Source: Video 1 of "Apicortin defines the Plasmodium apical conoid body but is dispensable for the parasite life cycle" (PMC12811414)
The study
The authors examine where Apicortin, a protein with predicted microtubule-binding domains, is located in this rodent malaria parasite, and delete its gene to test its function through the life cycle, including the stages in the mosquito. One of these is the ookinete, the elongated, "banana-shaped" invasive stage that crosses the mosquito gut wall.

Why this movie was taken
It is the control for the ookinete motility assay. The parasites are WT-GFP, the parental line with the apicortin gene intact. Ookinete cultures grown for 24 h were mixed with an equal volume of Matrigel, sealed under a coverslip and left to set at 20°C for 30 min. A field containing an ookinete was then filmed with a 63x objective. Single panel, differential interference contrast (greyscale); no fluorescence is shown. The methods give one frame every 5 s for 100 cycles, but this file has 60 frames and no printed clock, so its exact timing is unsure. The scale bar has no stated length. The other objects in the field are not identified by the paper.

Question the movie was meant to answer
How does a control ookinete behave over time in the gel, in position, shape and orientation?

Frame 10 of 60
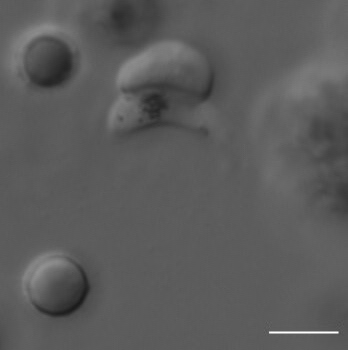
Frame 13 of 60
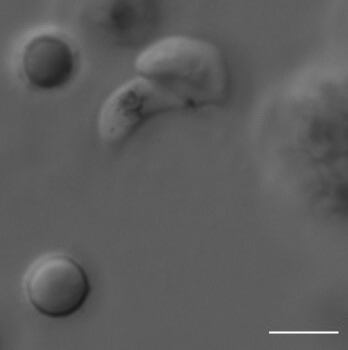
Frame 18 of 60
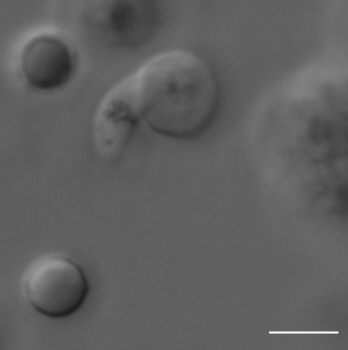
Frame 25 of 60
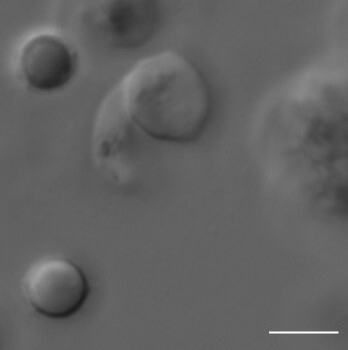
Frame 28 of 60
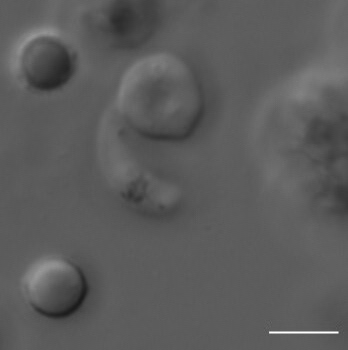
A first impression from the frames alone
Speed switches recur at the same places on the loop, not only at irregular times. Seen: the fast-to-slow switch comes with the pigment in nearly the same place on both laps (frames 10-11 and 46-47, as it passes the red cell's position). The slow-to-fast switch also recurs in one place (frames 26-27 and 56-57, on the far side of the red cell). The switch on the approach side does not match: slow creep in frames 1-5, but already fast there in frames 39-42. Inference: purely random fluctuation in thrust would not favour fixed places. Possible causes are local gel stiffness, drag from the red cell across the rear, a fixed depth profile of the path, or adhesive material left behind. The notes read the slow phases mainly as intrinsic fluctuation, so this is a real alternative. With fewer than two laps and only two matched switches, chance remains possible.

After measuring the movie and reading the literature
Crawling malaria parasite's speed changes partly repeat by place
In one movie of one malaria ookinete passing the same red blood cell twice, 2 of the 3 speed changes that could be compared between laps fell near the same place and 1 missed, which is too few to rule out chance.

One ookinete, in one movie, glides round a loop for 1.81 laps and meets the same red blood cell twice. The first reader said that its changes of speed recur at the same places. What would settle this cannot be done here: there are under two laps, the only other ookinete never retraces its path, and no lap lacks the red cell.

The speed changes are real. I tracked the pigment in all 60 frames and removed drift. It moves about 21 px/frame in fast stretches and 5.5 in slow ones. A granule farther back speeds and slows with it (r=0.87), so this is not pigment sliding inside the cell. Depth motion may contribute: the loop is elongated, the slow stretches lie near its long ends, and sharpness covaries with speed. It is not enough, because correcting for such a tilt only lowers the fast/slow ratio from 3.5 to 3.2, and distances along the body are not shorter in slow frames.

The place match is partial: 2 of 3 comparable switches. Fast-to-slow came at 115 and 131 degrees, slow-to-fast at 178 and 167. The approach switch missed by 43 degrees, and the fourth was never revisited. The second slowing was stepped, and the slow stay was twice as long on the first lap.

Chance is not excluded. The laps' speed profiles correlate at 0.77. One null gives p=0.002, another 0.05, and chaining stretches of the observed lengths gives both matches in 9-14% of draws. Once the first fits, the second usually follows, so the pair is nearly one coincidence.

The red cell is a plausible contributor. It is deformed on both passes, the rear body is necked on one, and speed returns on both as the rear draws out. But the parasite is also slow where nothing blocks it (frames 1-4, 31-37), and fast while first denting the cell. That the red cell causes slowing is untested. I put alternation plus local hindrance at about 40% and chance alone at about 40%.

The paper reports only percent motile. Its Fig 4C labels this field as the knockout, opposite to the video legend, so the control identity is uncertain. The nearest paper, PMC4286792, describes looping ookinetes in Matrigel and mean speeds. I found no lap-by-lap comparison by place, but read papers only by keyword passages.

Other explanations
1. Intrinsic fluctuation, place match by chance: about 40%. For: log-speed autocorrelation has a peak near 18 frames; 1 of 3 comparable switches misses by 43 deg; renewal null 9-14%; the two matches are nearly one coincidence. Against: correlation 0.77 and a physical squeeze at that place.
2. Fixed gel stiffness or material left on the track: about 10%. Against: the spot slow in frames 1-4 is fast in frames 39-41. Not separable from the red cell here.
3. Depth motion foreshortening the speed: about 8% as main cause, possible as a contributor. For: the loop is elongated (aspect 1.47), and the slow stretches lie near the ends of its long axis (148 and 328 deg), as a tilted circle would predict; pigment sharpness covaries with speed (r=-0.43). Against: correcting for that tilt only lowers the fast/slow ratio from 3.5 to 3.2, and constant speed would need about 75 deg of tilt. Pigment-to-granule chord is equal, slow 57.3 +/- 3.9 and fast 58.2 +/- 5.9 px, but covers only frames 5-17 and 28-43. Pigment-to-tip distance, hand-read in frames 23-34 and 49-60, is not shorter when slow (36.5 v 33.0 px).
4. Uneven or dropped frames: about 2%. No duplicates, and static-cell change per frame is similar (0.0028 v 0.0032; 0.0031 v 0.0035). Noise dominates, so this test is weak. The file has 60 frames against 100 in the methods.
5. Drift or brightness jumps (frames 27-28, 33-35, 45-47): rejected; drift is far below the speeds.

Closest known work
Nearest: PMC4286792 (opened, keyword passages): P. berghei ookinetes tracked in 3D in Matrigel, 10.5 um/min, helix period 2.4 min; it cites three modes (stationary rotation, spiralling, straight). Same: looping ookinete in Matrigel. Left as new: comparing speed at the same place on successive laps past a red cell, in one cell.
PMC8033522 (opened, passages): ookinetes circle on soft gels; path, not speed, adapts to elasticity, which bears against stiffness as cause; it suggests movement in blood may be limited to occasional displacement of a red cell.
PMC2742896 (opened, passages): Matrigel assay, mean 5.8 um/min. PMC3402405 (opened, passages): wild type 6.8 um/min, 84% helical. PMC3116815 (opened, passages): sporozoites, not ookinetes, deflected by pillars. PMC8033511 (opened, passages): commentary on circular ookinete paths. None of the passages read compares speed by place.
Not opened: PMC3906025 (Toxoplasma in 3D Matrigel) and PMC12884444 (sporozoite traction), seen only as abstracts.

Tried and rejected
An automatic pigment tracker slid off the cell and was replaced by seeded tracking. A granule refinement script crashed, so granule and tip positions are hand-read. Sporozoite tracking in Videos 3 and 4 jumped by up to about 110 deg per frame and was discarded. Depth motion, uneven frames and drift were tested and not supported as the main cause. The p=0.002 is not relied on: the renewal null is fairer and the comparison was chosen after seeing the movie.

